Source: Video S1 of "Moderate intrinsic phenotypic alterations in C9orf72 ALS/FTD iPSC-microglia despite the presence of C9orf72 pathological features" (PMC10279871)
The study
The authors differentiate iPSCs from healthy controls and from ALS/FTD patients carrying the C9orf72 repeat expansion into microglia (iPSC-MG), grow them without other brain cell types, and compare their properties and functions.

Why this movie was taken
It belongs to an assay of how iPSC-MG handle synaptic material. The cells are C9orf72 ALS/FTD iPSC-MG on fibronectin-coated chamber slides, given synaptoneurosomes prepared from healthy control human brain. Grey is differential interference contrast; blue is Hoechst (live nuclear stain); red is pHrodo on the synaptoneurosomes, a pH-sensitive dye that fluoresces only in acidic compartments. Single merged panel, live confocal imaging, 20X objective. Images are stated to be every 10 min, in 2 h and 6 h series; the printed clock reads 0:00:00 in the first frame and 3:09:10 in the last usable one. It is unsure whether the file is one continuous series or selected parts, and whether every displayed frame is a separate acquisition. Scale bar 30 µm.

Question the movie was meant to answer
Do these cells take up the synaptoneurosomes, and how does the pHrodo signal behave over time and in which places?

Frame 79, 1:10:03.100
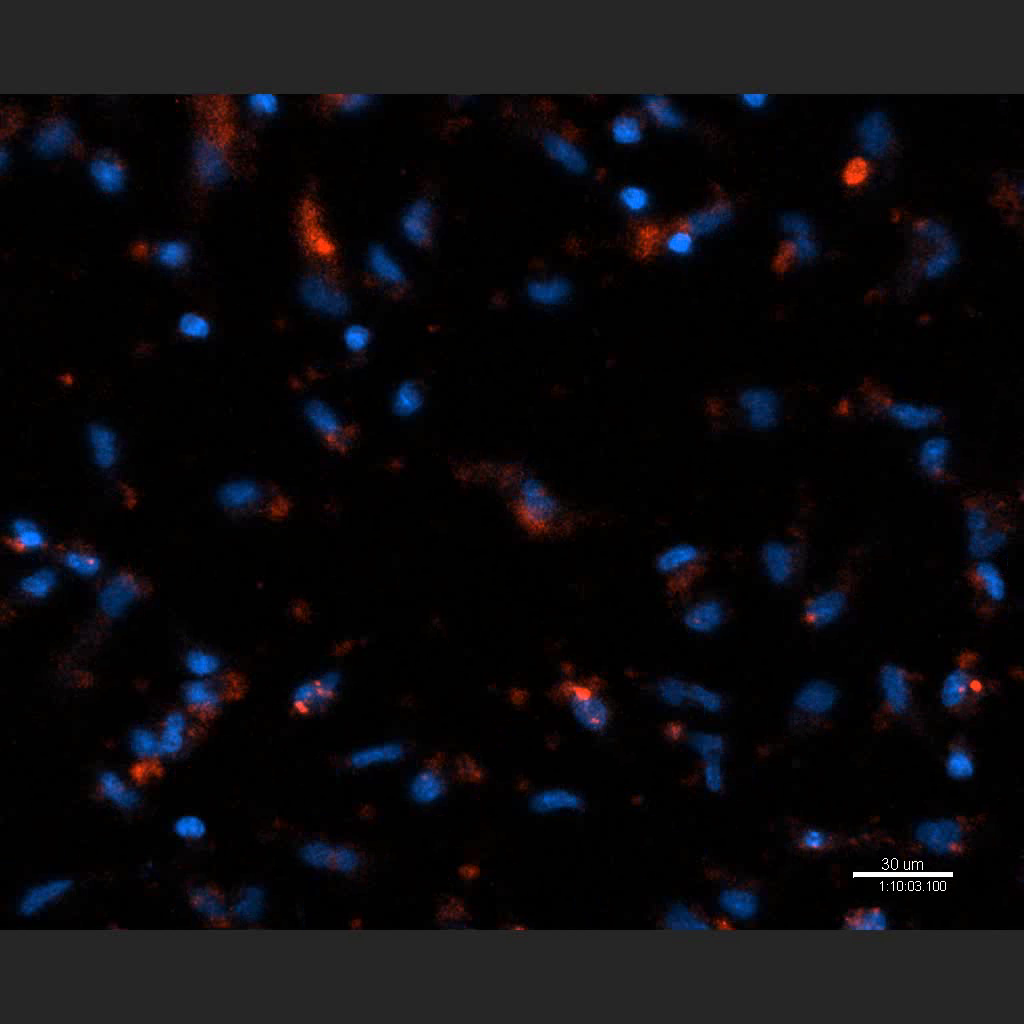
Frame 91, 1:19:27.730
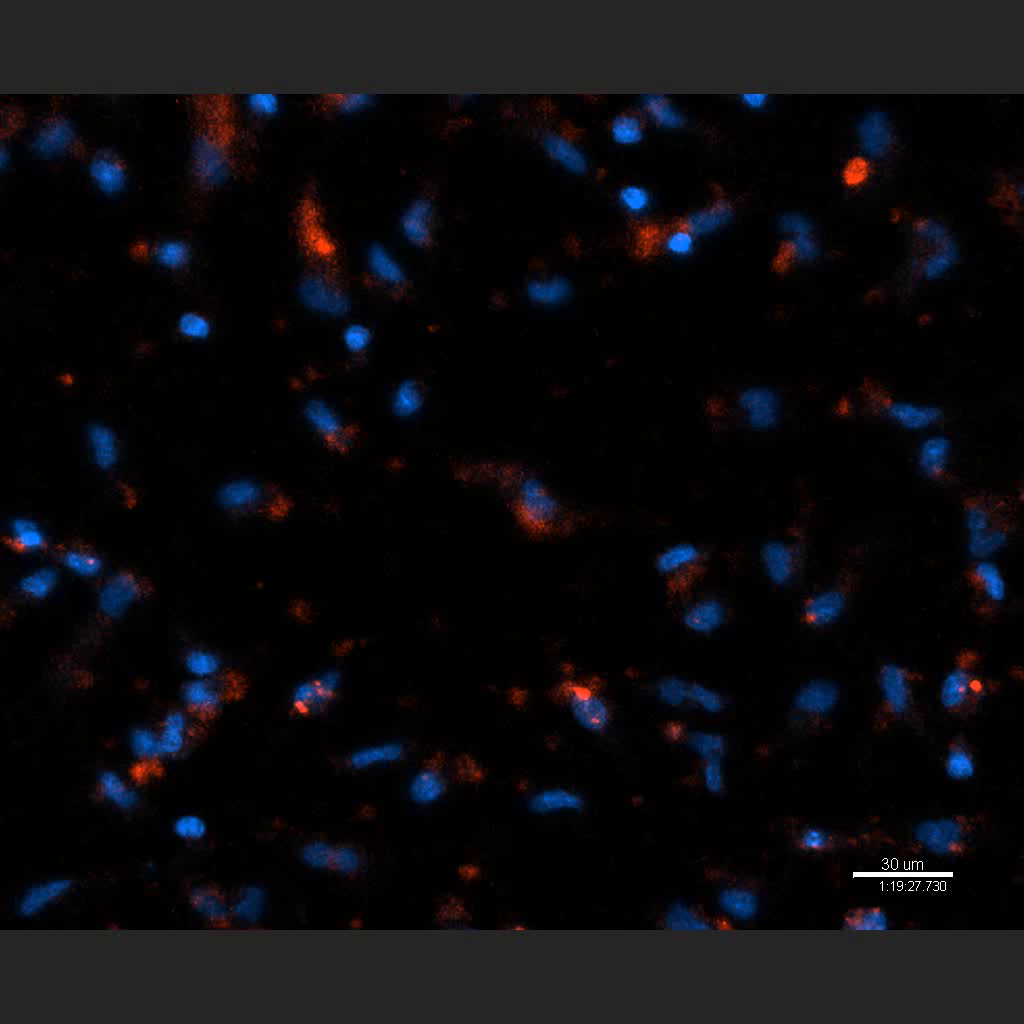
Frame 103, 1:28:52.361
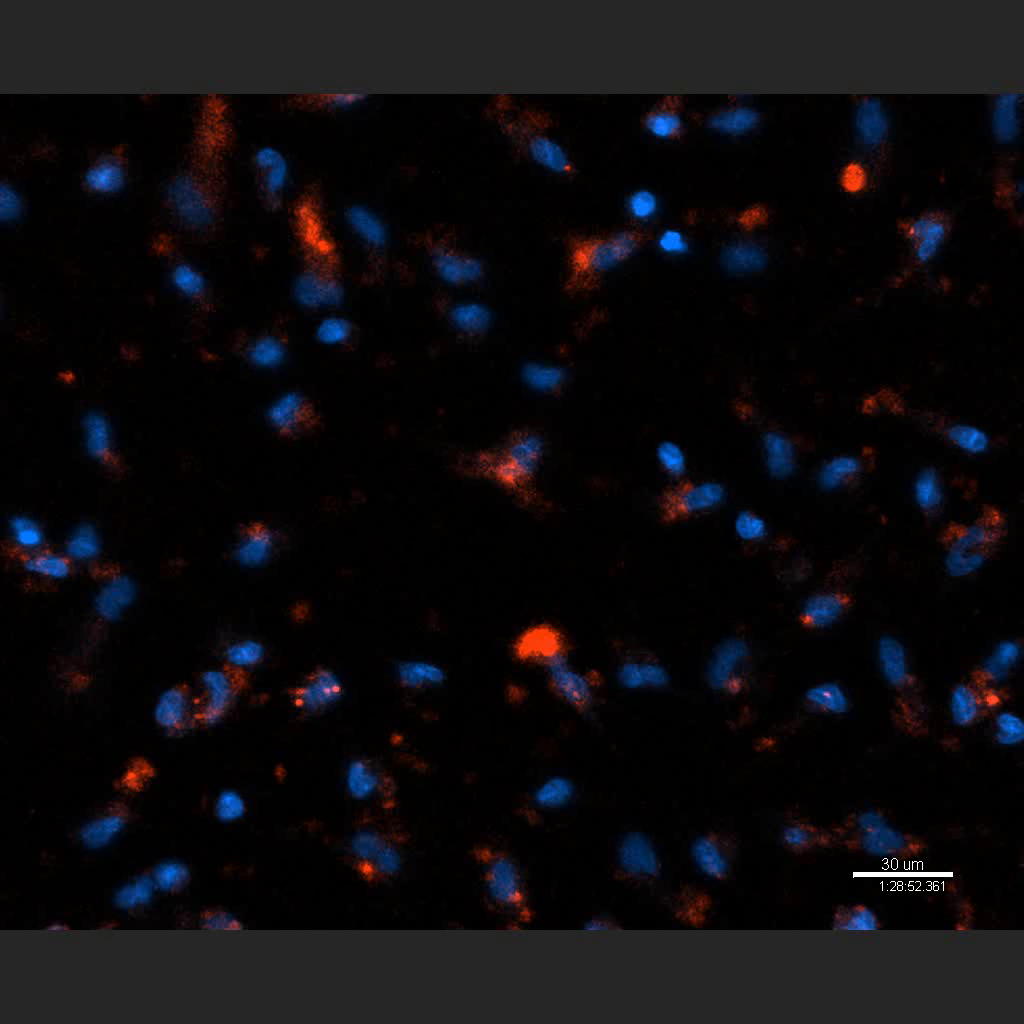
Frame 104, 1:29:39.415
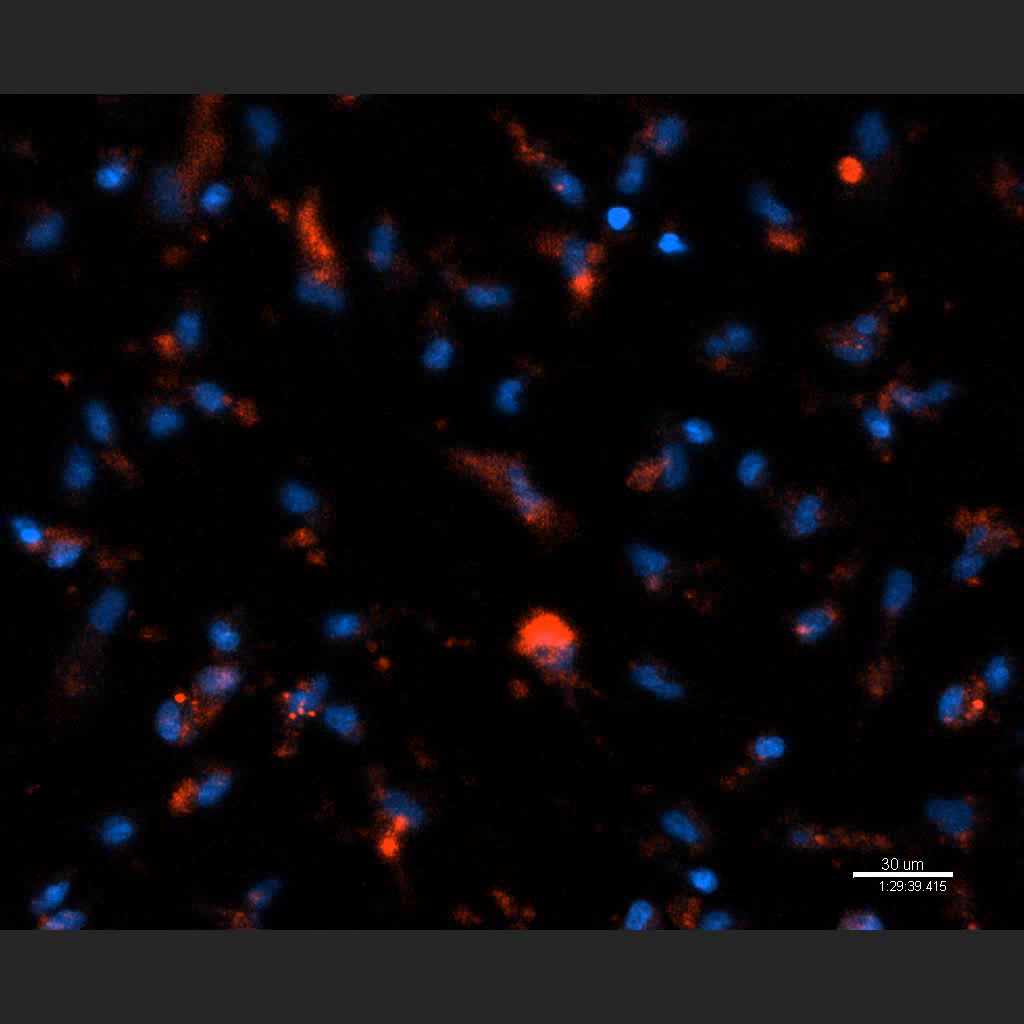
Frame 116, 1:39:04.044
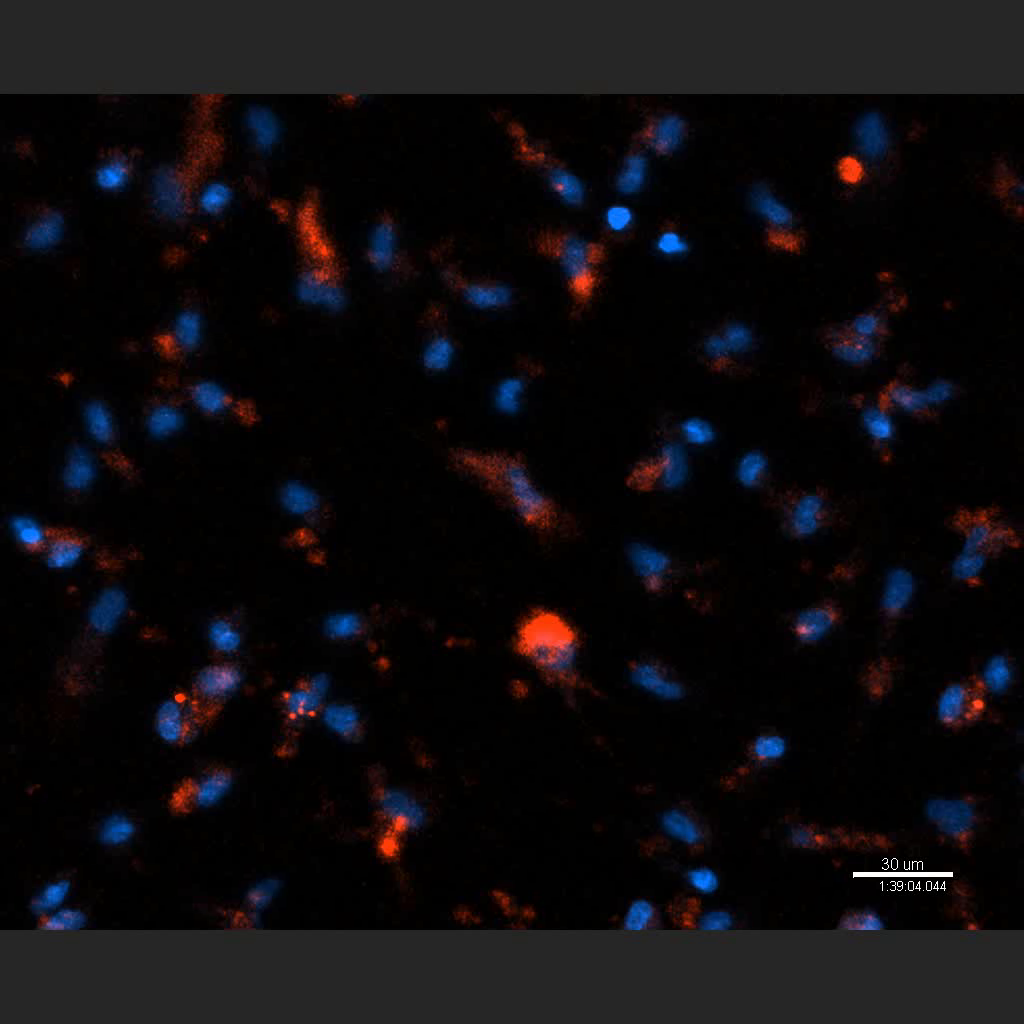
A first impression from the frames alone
Abrupt gain of a giant acidic mass, which then changes from a dome to filling the cell body. Seen: at 1:10 the probable same cell has a pHrodo spot a few micrometres wide. In the next image (1:20) an intense dome about 15 µm wide lies beside its nucleus. The dome widens, then elongates and moves with the nucleus (1:39), gains surrounding puncta (1:50), and by 2:00-2:19 is a rounded signal covering the nucleus. Background: phagosomes usually acidify over minutes, and a synaptoneurosome is far smaller than this mass. Inference: several hypotheses fit. The cell may have engulfed one very large aggregate. Many neutral phagosomes may have acidified or fused together. It may have taken over the contents of another loaded or dying cell. Alternatively, an external mass drifted in and was enclosed later. The one-image jump followed by redistribution is unlike the gradual loading in most neighbours.

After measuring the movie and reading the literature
One microglial cell rapidly fills with acidic cargo
In one of about 60 cultured human microglia-like cells in view, a large bright acidic mass appeared beside the nucleus within about 20 minutes, and the signal later covered the whole cell body; how it got there could not be tested.

The key tests cannot be run: there is no membrane marker, z-stack or pH-insensitive cargo label, no DIC from 0:40 to 3:09, and no second movie. What follows is one cell among 53-71 segmented nuclei.

The observation itself is real. The movie has one true acquisition about every ten minutes. The lower-central cell carries small pHrodo spots at 0:50-1:10, then an intense mass at 1:20 that is larger at 1:29. Its bright core grows from 12 to 68 to 109 square micrometres. Red within 18 um of the cell rises 194k, 406k, 613k, while the rest of the field rises 1.18-fold in the first step. Background, nuclear blue and a stationary patch are stable, so a gain change is excluded.

"Abrupt" needs narrowing. The cell was already loading (51k, 105k, 150k, 194k), so this is an acceleration over two steps. By 1:39 the mass and nucleus move together, puncta appear around them, and by 2:19 red covers 96% of nuclear pixels. At 2:49 only 1 of 56 nuclei is at least 90% covered. In DIC at 3:09 the cell is attached and branched.

Fast growth alone is not unique. Of eight growth flags, three are this cell and five lie elsewhere, three of those probably one lower-left cell. None of the five was far from a nucleus (1.3-5.6 um), against 14 um here.

My explanation, about 45%, is capture and acidification of a large load at a process or cell end, followed by transfer to the soma and spreading of acidic vesicles. Earlier spots near the same place, the neck and a process pointing there in early DIC support it. Against it, the brightest spot was 14.9, 5.7 and 14.0 um from the nucleus at 1:00, 1:10 and 1:20, so steady inward transport is not seen. The core and total red also fell after 1:29, when the nucleus was dim, so focus or a raised cell shapes part of the signal. Acidification or fusion of existing phagosomes is the main rival. Saturation forbids claims about leakage or true nuclear signal.

The paper reports population uptake and two-hour means; its Figure 6 shows strongly loaded cells in both control and C9orf72 cultures, and Supplementary Figure 7C one unmarked cell with a broad red cloud. It does not describe this event. The nearest opened paper shows branch-tip engulfment and transport to the soma in zebrafish microglia. What is left as new is one example with synaptic material. No C9orf72 effect is claimed.

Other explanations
1. Many neutral phagosomes acidify or fuse together, with little new cargo: about 22%. For: pHrodo reports pH; no visible source of red. Against: at 1:20 the red is concentrated off the nucleus. Cannot be tested without a pH-insensitive label.
2. Focus, tracking or shape change (raised cell, newly in-plane object, another cell): about 12%. For: no live z-stack is stated, dim nucleus at 1:29, red falls afterwards. Against: stable background and stationary patch, and the cell stays bright for 80 min. It surely contributes to shape.
3. Acidified contact outside the cell on a large clump, enclosed later (digestive exophagy): about 9%. For: mass starts beside the nucleus; microglia acidify outside large A-beta aggregates (PMC12997214). Against: moves with the nucleus by 1:39; pH reported there is about 6.4; no large clump at that spot in DIC to 0:40.
4. Taking over a loaded or dying neighbour: about 8%. For: size. Against: 0 saturated pixels within 80-200 px (24-59 um) before the event, and blue falls to 4-16 inside the mass at 1:20. A non-acidic, non-nuclear or out-of-plane source is open.
5. Dye leakage into cytosol and nucleus, or whole-cell staining: about 4%, late fill only. For: 0.96-1.00 of nuclear pixels covered in 1 of 56 nuclei. Against: pHrodo should dim at cytosolic pH; attached branched cell; saturation and depth blur can mimic filling.
6. Global gain or display change: excluded by field measures.

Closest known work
NEAREST: PMC9674339 (opened): zebrafish microglia form phagosomes at tips of branches averaging 20 um and transport them to the soma. Same: large load off the nucleus, later at the soma. Differs: apoptotic neurons in vivo, membrane marker. Left as new: only a single-cell example with pHrodo synaptoneurosomes whose acidic signal later covers the whole soma.
PMC4553390 (opened): zebrafish microglia take up neuronal debris in 20-30 min through bulbous protrusions and a 10 um phagosome-like structure; similar size and time, different cargo.
PMC12274743 (opened): mouse microglia fed pHrodo synaptosomes, live; expects rising signal, warns against saturation, advises z-stacks for degradation imaging; no burst in the passages read.
PMC12238831 (opened): human iPSC-microglia with pHrodo human synaptoneurosomes every 20-30 min, population measures; no single-cell burst in the passages read.
PMC12997214 (opened): acidified outside spaces made by microglia on A-beta aggregates; rival 3.
PMC13250125 (opened): engulfed material gathers in one large gastrosome in human microglia-like cells; here the signal ends spread.
PMC4813320, PMC4878183 (not opened; summaries): outside digestion of aggregated LDL and dead adipocytes.

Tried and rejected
Gain or display change: rejected. Repeated frames: counted once. Visible acidic neighbour as source: none found. Heart-shaped refractile doublet seen in DIC near (475,710) as the cargo: gone from that crop at 3:09, but no DIC between, so no link. Nuclear fill as proof of leakage: rejected, red is saturated there. Step ranking with a nucleus-centred 32 px window: inflated by nuclear movement; rechecked with 60 and 80 px windows. Off-nucleus bursts as a repeated route: came out against, 0 of 5 flags outside this cell. Steady inward transport of one spot: came out against, 14.9, 5.7, 14.0 um.

